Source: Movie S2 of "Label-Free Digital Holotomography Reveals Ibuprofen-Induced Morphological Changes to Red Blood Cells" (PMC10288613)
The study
The authors use label-free digital holotomographic microscopy to film living human red blood cells and test how different doses of ibuprofen, a common painkiller, affect them over time.

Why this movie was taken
It is one of a dose series (0.25 to 3 mM); this one is 0.5 mM. Fresh finger-prick blood from a healthy donor was diluted 1:1000 in PBS and left to settle in a dish for 10 min. Ibuprofen from a crushed tablet, dissolved in PBS, was added about 40 s after filming began, so the first frames are before the drug. No dye is used: grey level reports refractive index (brighter is higher), which in red cells mainly reflects haemoglobin. Single panel, 25 °C, tomograms every 2 s for 20 min; about half the file's frames are distinct. Scale bar 10 µm. Whether the view is a slice or a projection is not stated.

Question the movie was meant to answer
Does the shape of red blood cells change after 0.5 mM ibuprofen is added, and if so, how and when over 20 min?

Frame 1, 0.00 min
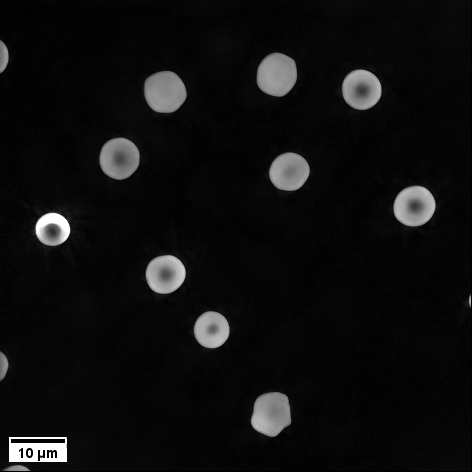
Human red cells have no nucleus: each is a haemoglobin solution inside a lipid bilayer, braced by a spectrin-actin skeleton tied to the membrane through band 3 and glycophorin C. Surplus membrane area relative to volume, together with bilayer curvature and skeletal elasticity, normally favours a biconcave disc that can squeeze through capillaries. Other work shows that a slight expansion of one leaflet can tip this balance: outer-leaflet expansion produces spiculated echinocytes, inner-leaflet expansion cupped stomatocytes, and anionic amphiphiles or a nearby glass surface can do the former [PMC6474605]. Ibuprofen is an amphiphilic, mostly anionic drug at neutral pH, so if it enters the bilayer it would probably favour the outer leaflet, and the experiment tests whether 0.5 mM is enough to change shape.

The drug has not yet been added, and the population is already mixed. Most cells are smooth discs about 7–8 µm across, several with the low-index central dimple of a discocyte, where haemoglobin is thinner; the smallest disc is about 6.9 µm. Three lack a clear dimple and have slightly angular outlines, most obviously the lowest whole cell, perhaps an early departure from the disc caused by dilution in protein-free PBS or contact with the dish. One narrower cell, about 6.5 µm, has a thick, high-index rim around an off-centre hollow, suggesting a cup-shaped stomatocyte, possibly tilted. These pre-existing variants cannot be credited to ibuprofen.

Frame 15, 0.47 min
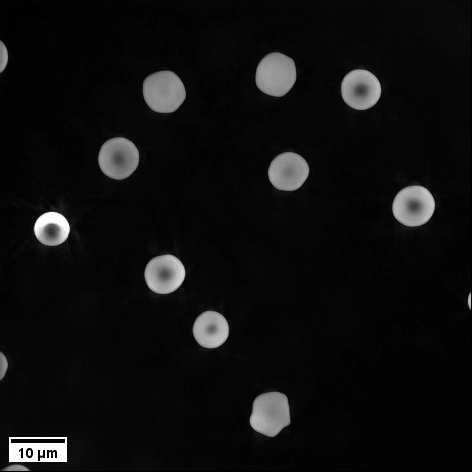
The cells hold their resting shapes through almost all of the half-minute before ibuprofen acts, so membrane curvature and skeletal elasticity appear to be balanced on this timescale. The dimpled discocytes keep their dimples, the three angular cells keep the same corners, and the cup-like cell keeps its hollow off-centre on the same side. None of them rolls, as expected of cells that have settled on the dish. The angular outlines are therefore standing deformations rather than passing undulations; known thermal flicker of the red-cell membrane is only tens of nanometres and would hardly register here.

In the last few seconds all ten cells shift together by about 0.1 µm and broaden by about 1%. A movement shared by every cell is mechanical rather than cellular, so the dish was probably disturbed, perhaps as the drug went in, and the clean baseline ends at about 0.43 min.

Haemoglobin signal stays nearly steady within each cell, giving no sign of lysis or marked swelling. This baseline suits abrupt changes after dosing, but under half a minute is too short to exclude a slow drift toward echinocytes caused by PBS or the dish surface over 20 minutes.

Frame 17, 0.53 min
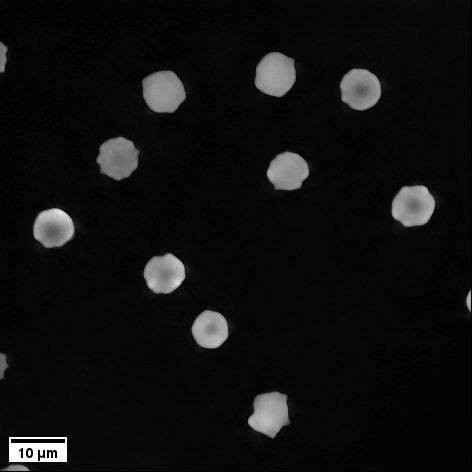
The red cells abruptly shift along the stomatocyte–discocyte–echinocyte axis, the direction expected if ibuprofen expands the outer leaflet. Smooth discocytes develop scalloped rims and shallower dimples, most clearly in the cell above the cup, which now carries many short blunt projections. The cup-like cell opens toward a disc, widening from about 6.6 to 7.6 µm, and the already angular lowest cell sharpens its corners. Most discs also broaden slightly, by up to 2%, as haemoglobin spreads from the rim into the filling dimple. Such early crenation probably balances outward bilayer bending against spectrin elasticity.

The step takes about 4 s and affects nearly every cell, which favours a shared chemical trigger over slow PBS or dish-surface drift. It comes right after the whole field was nudged at about 0.47 min, so the drug probably arrived near 30 s and the nominal 40 s is approximate. The cells otherwise stay put, so sustained flow deformation is unlikely, but tablet excipients or changes in pH or tonicity remain possible. Haemoglobin is retained; the weaker cup-rim signal fits redistribution as the cell opens.

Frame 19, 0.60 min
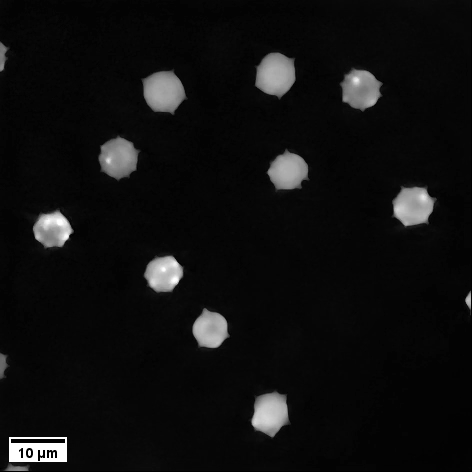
The red cells progress from blunt crenation to true echinocytes within about 4 s. Broad scallops tighten into narrow, pointed spicules, several at corners already visible on the rim. This is expected if outward bilayer bending keeps growing while the spectrin skeleton resists shear, confining high curvature to small tips separated by smoother membrane.

Spicules probably also form on the cell faces: compact high-index spots appear where dimples were filling in, as haemoglobin-filled projections seen end-on would produce. The former cup-like cell now carries several, so it has passed from cup through disc to echinocyte in seconds. Cells differ in stage: the smallest has only a few points and a faint dimple, while the dimple-free cells bear sparse rim spicules around smooth bodies.

Several bodies narrow slightly, consistent with rounding up, though water loss from added solutes could contribute. Haemoglobin is retained, so there is no sign of lysis.

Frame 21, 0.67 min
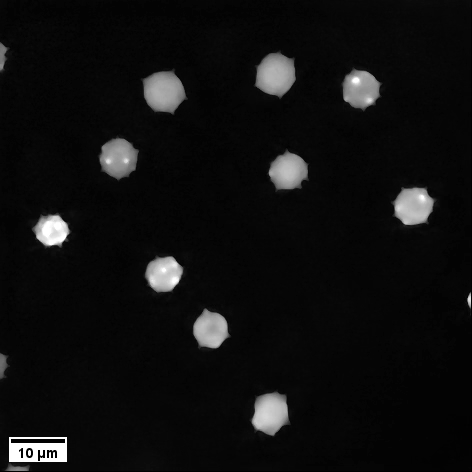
The red cells continue toward rounder, more spiculated echinocytes, but no longer in unison. The highest-index cell changes most, in about 4 s: its low-index centre fills with bright patches, its rim gains sharper spicules, and it contracts from roughly 7.0 to 6.4 µm. This fits a flattened echinocyte rounding toward a globular one, thickening as its footprint shrinks. Its higher index could reflect water loss concentrating haemoglobin, but thickening alone can raise apparent index in a projection or a limited-angle tomogram.

Elsewhere the advance is smaller. The neighbouring discocyte-derived cell gains a second compact face spot, and the two rightmost whole cells fill their remaining dimples around sharper spots and narrow by about 0.3 µm, supporting the idea of haemoglobin-filled spicules on cell faces. The smallest disc-derived cell keeps its faint dimple and the two upper dimple-free cells barely change. Such uneven responses in one bath probably reflect differences in surface-to-volume ratio, cell age or dish contact. Those same differences would also make osmotic shrinkage uneven, so some water loss remains possible.

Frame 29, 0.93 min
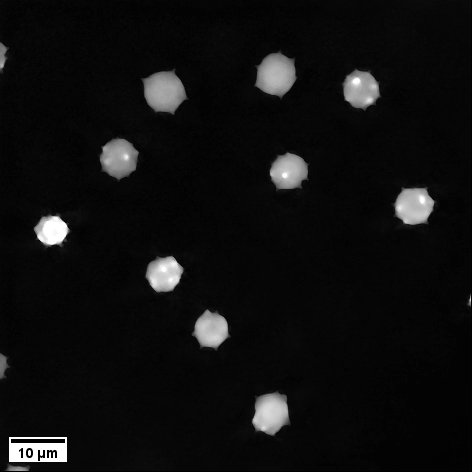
The red cells keep moving toward rounder echinocytes, but more slowly: over these 16 s most narrow by only another 1–2%, and the visible changes are mostly local. The smallest disc-derived cell catches up, its faint dimple nearly filling while new points appear around its lower and left rim. The highest-index cell fills into an almost uniform centre and shrinks the most, from about 6.4 to 6.1 µm, as expected if it thickens toward a spheroechinocyte with short spicules; its near-saturated signal cannot separate thickening from haemoglobin concentration.

The spicules are not yet fixed. One face spot on the cell above it dims and spreads while its partner persists, and the cell near the middle of the group gains a bright face spot after one brightened at its nearby rim. Because most rim points stay in place, whole-cell rolling is unlikely; spicules probably grow, shrink or slide as bilayer bending and spectrin shear rebalance, though movement out of focus could also dim a spot. The two upper dimple-free cells barely change, and no cell loses its haemoglobin.

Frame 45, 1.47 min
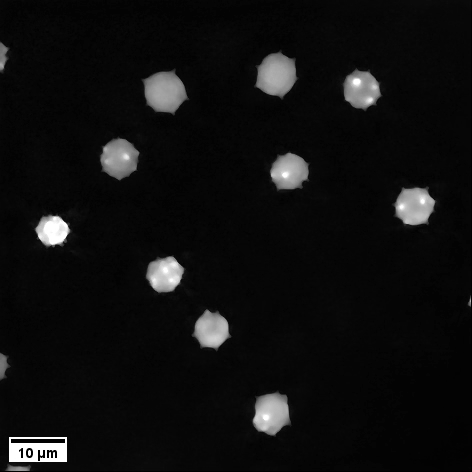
The red cells stop narrowing and settle near a spiculated shape. Most cells reach their smallest width at about 0.8–1.1 min, roughly 5% below baseline on average, and by the end of this interval most have begun to broaden again by less than 0.1 µm. Drug entry and membrane bending have therefore probably come close to balance with spectrin elasticity, and may just have passed their peak. The mixture of shapes persists. The two upper dimple-free cells still carry only sparse corners, while the highest-index cell has short knobs closely packed around a rounded body.

Local remodelling continues. Within about 8 s the lowest cell gains a compact high-index spot on its face, just inward from a faint one near its rim, and then keeps it. Its other corners hold, so a spicule probably grew or slid inward without the cell rolling. The rightmost cell also sharpens a second face spot, and the neighbour of the highest-index cell resolves its broad patches into several discrete spots.

No cell has regained a dimple, so any easing is still slight. Ibuprofen beginning to reach the inner leaflet is one possible reason, which this movie does not report directly. Haemoglobin remains inside.

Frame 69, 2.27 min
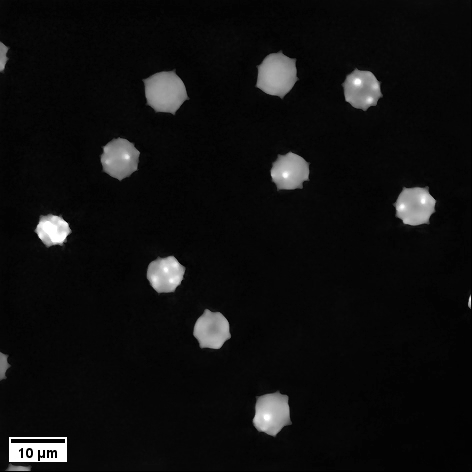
The first red cell now begins to regain a disc shape, while all the others relax more quietly as echinocytes. In the smallest disc-derived cell, the central dimple that had nearly filled reappears, and several of its lower and side rim points become shorter and blunter. It broadens by about 0.2 µm, so haemoglobin is probably being displaced from the centre as the faces flatten or sink.

The other cells keep most of their face spots and rim points, but every one of them broadens slightly, by up to about 0.2 µm. Such a shared trend makes a purely local readjustment in one cell less likely: outward bending is probably easing throughout the bath, and this cell shows it first. Other work shows that uncharged forms of weak-acid drugs can cross bilayers, so ibuprofen reaching the inner leaflet could be responsible, but so could dilution of the dose.

The highest-index cell stays round and knobbed, but its nearly uniform interior becomes patchier, with clearer low-index gaps. This probably reflects knobs shifting as the cell starts to flatten. Spicules that persist despite the broadening are consistent with support from the spectrin skeleton. Haemoglobin remains inside every cell.

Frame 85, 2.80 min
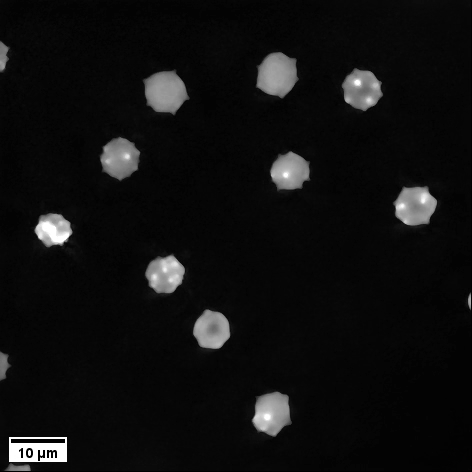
The smallest disc-derived cell continues its return toward a disc: its low-index dimple deepens gradually and most of its rim spicules flatten, leaving one clear point at the top and faint corners elsewhere. Its width is now nearly constant, so haemoglobin is probably moving from the sinking centre toward the rim rather than the cell swelling. Because the reversal has continued for another half-minute, a brief readjustment is less likely. Weakening outward bending, perhaps as ibuprofen reaches the inner leaflet, would let spectrin elasticity pull the spicules down.

Other cells are flattening too, though they remain echinocytes. The highest-index cell's bright core narrows to a band as separate knobs emerge, and it broadens by about 0.3 µm; its lower neighbour and the two rightmost whole cells broaden by about 0.1–0.2 µm and show darker membrane-covered areas between their spots. The uppermost right cell keeps its three face spots and the rightmost its two. This fits haemoglobin thinning between spicules. The remaining cells mostly hold their spicules, and none loses its haemoglobin.

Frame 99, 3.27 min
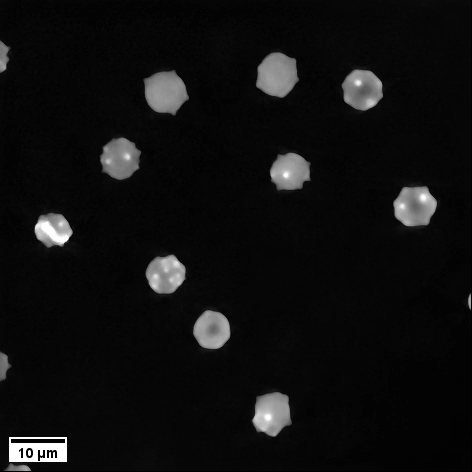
The return toward a disc now becomes plain beyond the smallest disc-derived cell. That cell loses its last clear point at the top and becomes a nearly smooth, dimpled disc. The two rightmost whole cells follow: low-index dimples deepen and their rim spicules broaden into blunt corners. The uppermost right cell drops from three face spots to two as the weakest merges into the right rim, and a second is already spreading. The rightmost cell keeps two, though its elongated upper patch rounds up and shifts toward the rim. Both broaden by about 0.2 µm, as expected if haemoglobin leaves collapsing spicules and the sinking centre while the cell flattens.

The highest-index cell merges its bright patches into one smooth ridge beside a thinner region, so its knobs are fusing as it flattens unevenly. Its lower neighbour rounds off while keeping distinct face spots. Elsewhere, reversal is partial: the two upper dimple-free cells smooth along part of their rims, while the lowest cell hardly changes.

The average cell is back to about its pre-dose width, although most still carry spicules. Ibuprofen reaching the inner leaflet would explain this, but so would a concentrated initial dose thinning out as it mixes through the dish.

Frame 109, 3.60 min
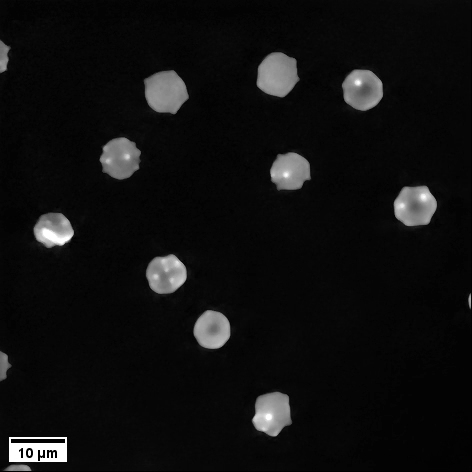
The red cells keep relaxing toward discs, with spicules disappearing one by one rather than all together. The uppermost right cell loses one of its two face spots within about 12 s, its dimple darkens and its rim smooths, so haemoglobin probably drains from that spicule as the face sinks. Stepwise loss suggests that each spicule stays up until bilayer bending can no longer hold it against spectrin elasticity.

The highest-index cell widens by roughly 0.3 µm as its ridge shrinks toward the lower edge, leaving a thinner area with two faint knobs. It is spreading unevenly, probably as a lopsided disc or cup. Its lower neighbour also rounds off, and the upper-left dimple-free cell blunts its corners.

The smallest disc-derived cell stays a smooth disc without visibly deepening into a cup, so its relaxation may be levelling off. The cell above the highest-index one still keeps most of its spicules, so thresholds or recovery rates differ between cells. No lysis is visible.

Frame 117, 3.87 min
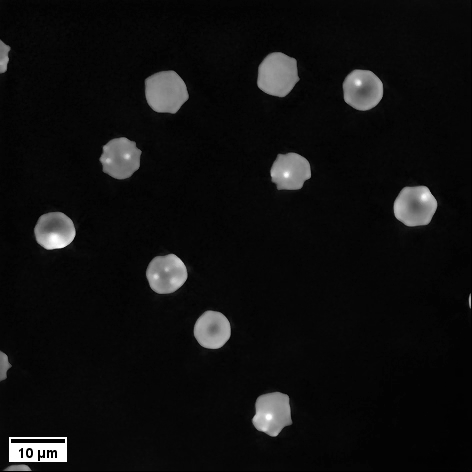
The highest-index red cell drops out of its spiculated state and becomes a smooth, lopsided cup. Its ridge shrinks slowly at first. Then, within about 8 s, the ridge and the remaining knobs merge into one thick lower margin beside a broad low-index hollow. This rapid collapse suggests a threshold: once outward bending weakens enough, spectrin elasticity flattens the last folds together. The cell broadens by about 0.5 µm as its peak signal falls, consistent with haemoglobin spreading into a thinner layer, though some water uptake is possible. This is the cell that began as a cup, but it is not simply regaining that shape: it is now about 0.9 µm wider, and its thick margin lies on the side opposite the original one.

Other cells keep losing spicules singly. The rightmost whole cell drops from two face spots to one, and the highest-index cell's lower neighbour falls to three. The cell above it and the lowest cell still resist, while the smallest cell stays a stable disc.

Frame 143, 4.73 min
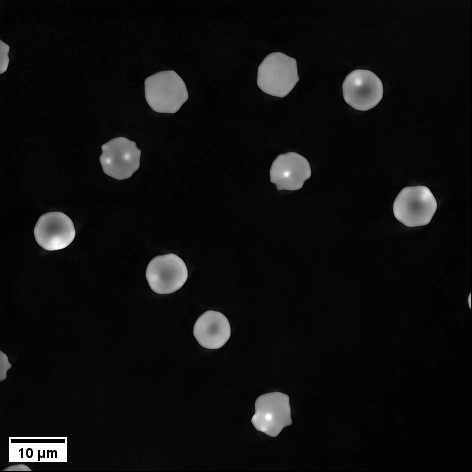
The red cells keep relaxing toward discs, and the lower neighbour of the highest-index cell now nearly completes the change. Its face projections go in sequence: the one nearest the right rim merges into the margin within about 20 s, then the last two fade and a central dimple opens, leaving one faint patch beside the left rim. Haemoglobin is probably draining from each collapsing spicule into the thickening rim, since the cell's width hardly changes.

The highest-index cell evens out its lopsided cup: its hollow becomes rounder and more central, and the thick lower margin shrinks. It is approaching a disc about 1 µm wider than it was before dosing, so crenation followed by relaxation appears to have moved it to a different shape from the one it started with.

The rightmost cell's last face spot dims into its rim. The cell above the highest-index one blunts several rim points but keeps both face spots, and the lowest cell still resists. No cell deepens into a stomatocyte, so outward bending appears to be easing rather than reversing.

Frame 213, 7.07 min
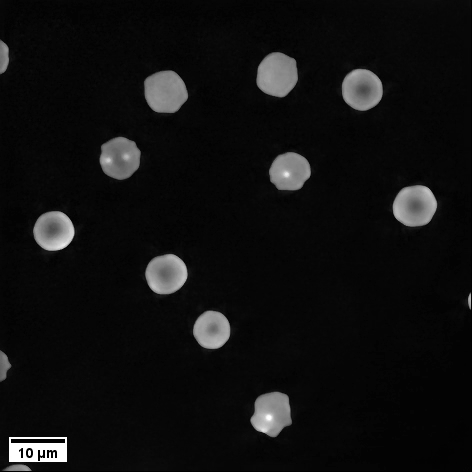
The red cells split more clearly into recovered discs and cells still held in echinocyte form. In four cells, the last folds flatten early in this interval. The lower neighbour's remaining patch merges into its rim within about 25 s, the rightmost cell's fades over a similar time, and the uppermost right cell loses its face spot soon after. The highest-index cell is slower, its thick lower margin evening out over more than a minute, probably as haemoglobin redistributes around the rim.

Recovery is incomplete even in the discs. The four that began as dimpled discs are now about 3–4% wider than before dosing, with shallower dimples, and the former cup has become a flatter disc with a dimple near its centre. All five therefore sit slightly toward the echinocyte side of where they started, as a residual outward-bending bias would leave them, unless the cup was partly tilt.

Two cells keep face spicules while their rims blunt, and the lowest loses one bright corner but keeps its main spot. Outward bending is probably still easing, but these cells may need a lower threshold. The dimple-free cells, angular or rounded before dosing, regain no dimple. The smallest disc stays stable, and no cell loses its haemoglobin.

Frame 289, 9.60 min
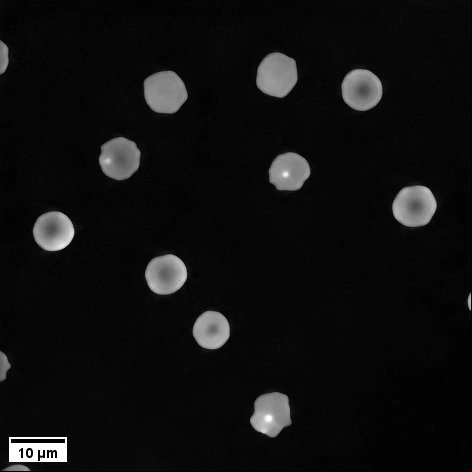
The red cells' recovery slows nearly to a standstill, with one late exception: the cell above the highest-index one collapses one of its two face spicules. Its more central spot holds steadily until about 7.8 min, then vanishes within about 8 s, leaving a shallow low-index dimple where haemoglobin has thinned. So abrupt an end after minutes of persistence fits a threshold at which spectrin elasticity overcomes the bending that held the spicule up. The spicule beside the left rim then persists for over a minute, next to a notched margin. Outward bending therefore probably eased only enough to release one spicule, while local curvature or skeletal strain near the rim may stabilise the other.

The five recovered discs, including the smallest, keep their dimples and widths, without deepening into cups. The two most resistant cells, the lowest and the one near the middle of the group, retain their face spots and rim corners. Slow drug redistribution between leaflets or mixing in the bath could both produce this long tail. Haemoglobin stays inside every cell.

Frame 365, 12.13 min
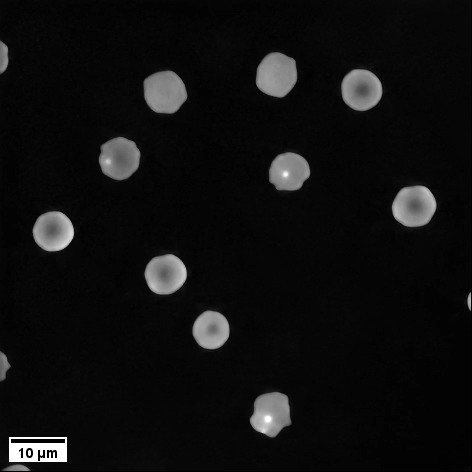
The red cells now hold a steady mixture of shapes: over these two and a half minutes, no cell loses or gains a spicule. The cell above the highest-index one keeps its single face spicule beside the notched left rim, and the two most resistant cells keep their face spots and corners. The long recovery tail has therefore probably run out, leaving outward bending and spectrin elasticity balanced at a different shape in each cell. Some residual bending bias, or locally strained skeleton at the remaining spicules, could hold them up.

The only hint of continuing relaxation is in the highest-index cell, whose thick lower margin evens out slightly as haemoglobin probably finishes redistributing around the rim. The recovered discs neither deepen into cups nor crenate again, so slow echinocyte drift from PBS or the dish is not evident in them. Steady haemoglobin signal and width argue against lysis or marked swelling.

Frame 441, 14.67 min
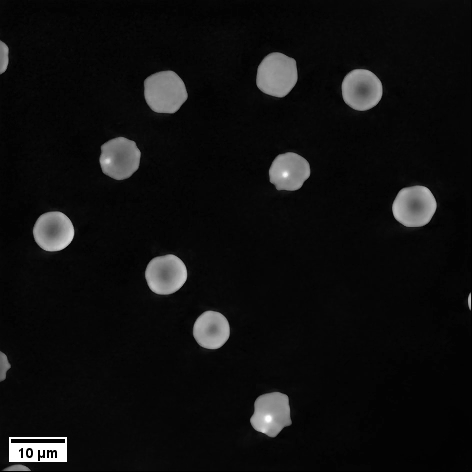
The red cells stay in the same mixture of shapes for another two and a half minutes, so the plateau now spans more than six minutes since the last spicule collapsed. Five dimpled discs persist beside three cells that each keep a haemoglobin-filled face spicule and two angular, dimple-free cells. Rim outlines and cell widths show no trend in any of them, including the cells with remaining spicules, where a lingering relaxation would be expected first. Even the highest-index cell, whose lower margin was still evening out, now holds its rim steady.

The lowest cell keeps its sharp corners. This long hold suggests that the remaining spicules are stable rather than merely slow to collapse, as expected if locally strained spectrin or residual outward bending supports them, although the movie cannot show whether ibuprofen has equilibrated across the bilayer. No disc cups or crenates again, and haemoglobin stays inside every cell.

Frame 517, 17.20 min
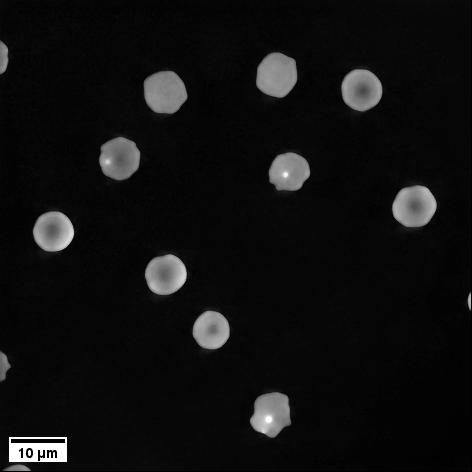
The red cells hold their mixed shapes without measurable change. The cell above the highest-index one keeps its face spicule beside the notched left margin, the cell near the middle of the group keeps its compact face spot, and the lowest cell keeps its main spicule and corners. Their outlines vary slightly from moment to moment but do not become smoother. The spicules have now stood for over nine minutes since the last collapse, so they probably rest in stable positions, where locally strained spectrin or residual outward bending balances the membrane's tendency to flatten.

The five dimpled discs, including the smallest, neither cup nor crenate again. Their dimples stay shallower than before dosing in the four that began as dimpled discs, so the membrane has not crept back to its original balance during the plateau. No cell lyses.

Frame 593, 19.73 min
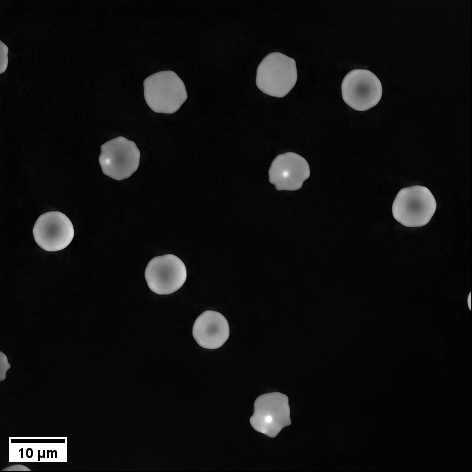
The red cells end the recording in a stable mixture of shapes. Five remain dimpled discs, three still carry a haemoglobin-filled face spicule, and the two dimple-free cells keep their angular outlines. No spicule has formed or collapsed since about 7.9 min, so bilayer bending and spectrin elasticity have probably stayed balanced in each cell for nearly 12 minutes. The cell above the highest-index one keeps its rim corners and left notch, so even the cells with spicules are not slowly smoothing.

Overall, the cells crenated within seconds near dosing, began to broaden again from about 1 min, and partly recovered their shapes, mostly between about 2 and 8 min. Ibuprofen entering the outer leaflet and later reaching the inner one would fit, but so would a brief concentrated dose that diluted. This movie alone cannot separate these, or exclude tablet excipients. Haemoglobin stays inside every cell, so the response remained non-lytic for 20 minutes.

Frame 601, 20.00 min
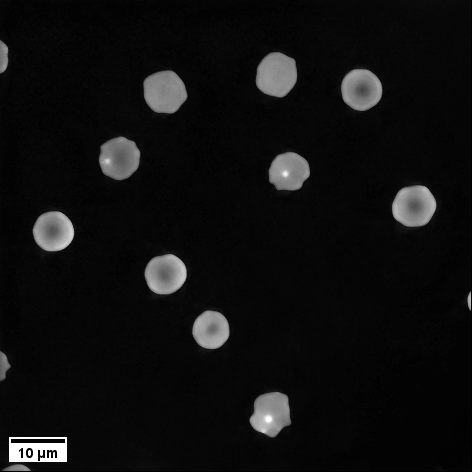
The red cells do not visibly change over these last 16 s, so the recording ends on the same mixed plateau. The five discs keep their dimples, the two dimple-free cells keep their corners, and the three resistant cells keep their face spicules and rim notches. The only possible difference is in the cell above the highest-index one, whose face spicule looks slightly dimmer. Its position and the notch beside it hold, so this is more likely a small fluctuation or focus change than the start of a collapse.

This persistence suggests that membrane bending and spectrin elasticity remain balanced in each cell, but it does not show that recovery is complete. The three resistant cells might still relax later, and whether washing out the drug would release their spicules cannot be judged here. Every cell retains its haemoglobin to the end, with no sign of lysis.

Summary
Red-cell shape balances bilayer curvature against the elasticity of the spectrin skeleton, for a given surface area and volume. Before dosing, the ten whole cells held mixed resting shapes: dimpled discs, angular or dimple-poor cells and one high-index cup. Between 0.47 and 0.53 min nearly all crenated, just after the whole field was nudged. By 0.60 min they bore pointed spicules, and by 0.93 min haemoglobin-filled spots had replaced most dimples and the cells had narrowed by about 5% on average. Outer-leaflet expansion by ibuprofen would probably bend the membrane this way, as anionic amphiphiles are known to do [PMC6474605], while spectrin confines the bending to spicules.

Recovery began as a slight broadening of nearly all cells from about 1 min. A dimple returned first in the smallest disc, by 2.27 min, and in others by 3.27 min. Spicules usually disappeared one at a time, some within seconds, as if each had its own collapse threshold. By about 7 min five cells were dimpled discs, including the former cup. The last spicule to collapse was gone by about 7.9 min. Three cells then kept one main face spicule to 20 min, and two dimple-free cells stayed angular. Ibuprofen reaching the inner leaflet or dilution of an initially concentrated dose could explain recovery. No whole cell lysed.

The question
Yes: shape changes near dosing, within seconds, and then largely but incompletely reverses. The frames at 0.47, 0.53 and 0.60 min show the onset; 0.93 min shows widespread echinocytes; 3.60 min shows mixed recovery; 9.60 and 20.00 min show the lasting plateau of five discs, three cells with face spicules and two angular cells. Even the four recovered cells that began as dimpled discs end about 3–4% wider, with shallower dimples.

The movie answers how and when clearly, but whether ibuprofen is the cause only partly. Crenation precedes the nominal 40 s addition; the nudge suggests dosing near 30 s. In the same study's 3 mM movie, crenation begins as abruptly but the cells become compact, narrow by about 10% and do not regain discs by 20 min, so the response grows with the added dose. Tablet excipients would rise with it too, and without a vehicle control, pH, tonicity or mixing also remain possible. Ten cells from one donor cannot establish how general the response is.

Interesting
1. The cup ends as a wider disc, about 7.6 rather than 6.5 µm across, with lower peak index. Transient crenation may have moved it to another stable shape, or it may have gained water or been tilted. I am confident of the change, not the cause. Volume and total haemoglobin from full tomograms, followed by drug washout, would test this.

2. Three face spicules persist for about 12 minutes after the last collapse. Locally strained or remodelled skeleton might pin them; residual drug or dish contact are alternatives. Persistence is clear, pinning speculative. Washout, repeat dosing and spectrin or band 3 imaging could show whether spicules return to the same sites.

3. Starting shape may predict response: four of five clearly dimpled discs recover, whereas the two upper dimple-free cells grow only sparse rim points. Surface-to-volume ratio or cell age could matter. Confidence is low with ten cells; density-sorted cells and pre-dose volume measurements would test it.

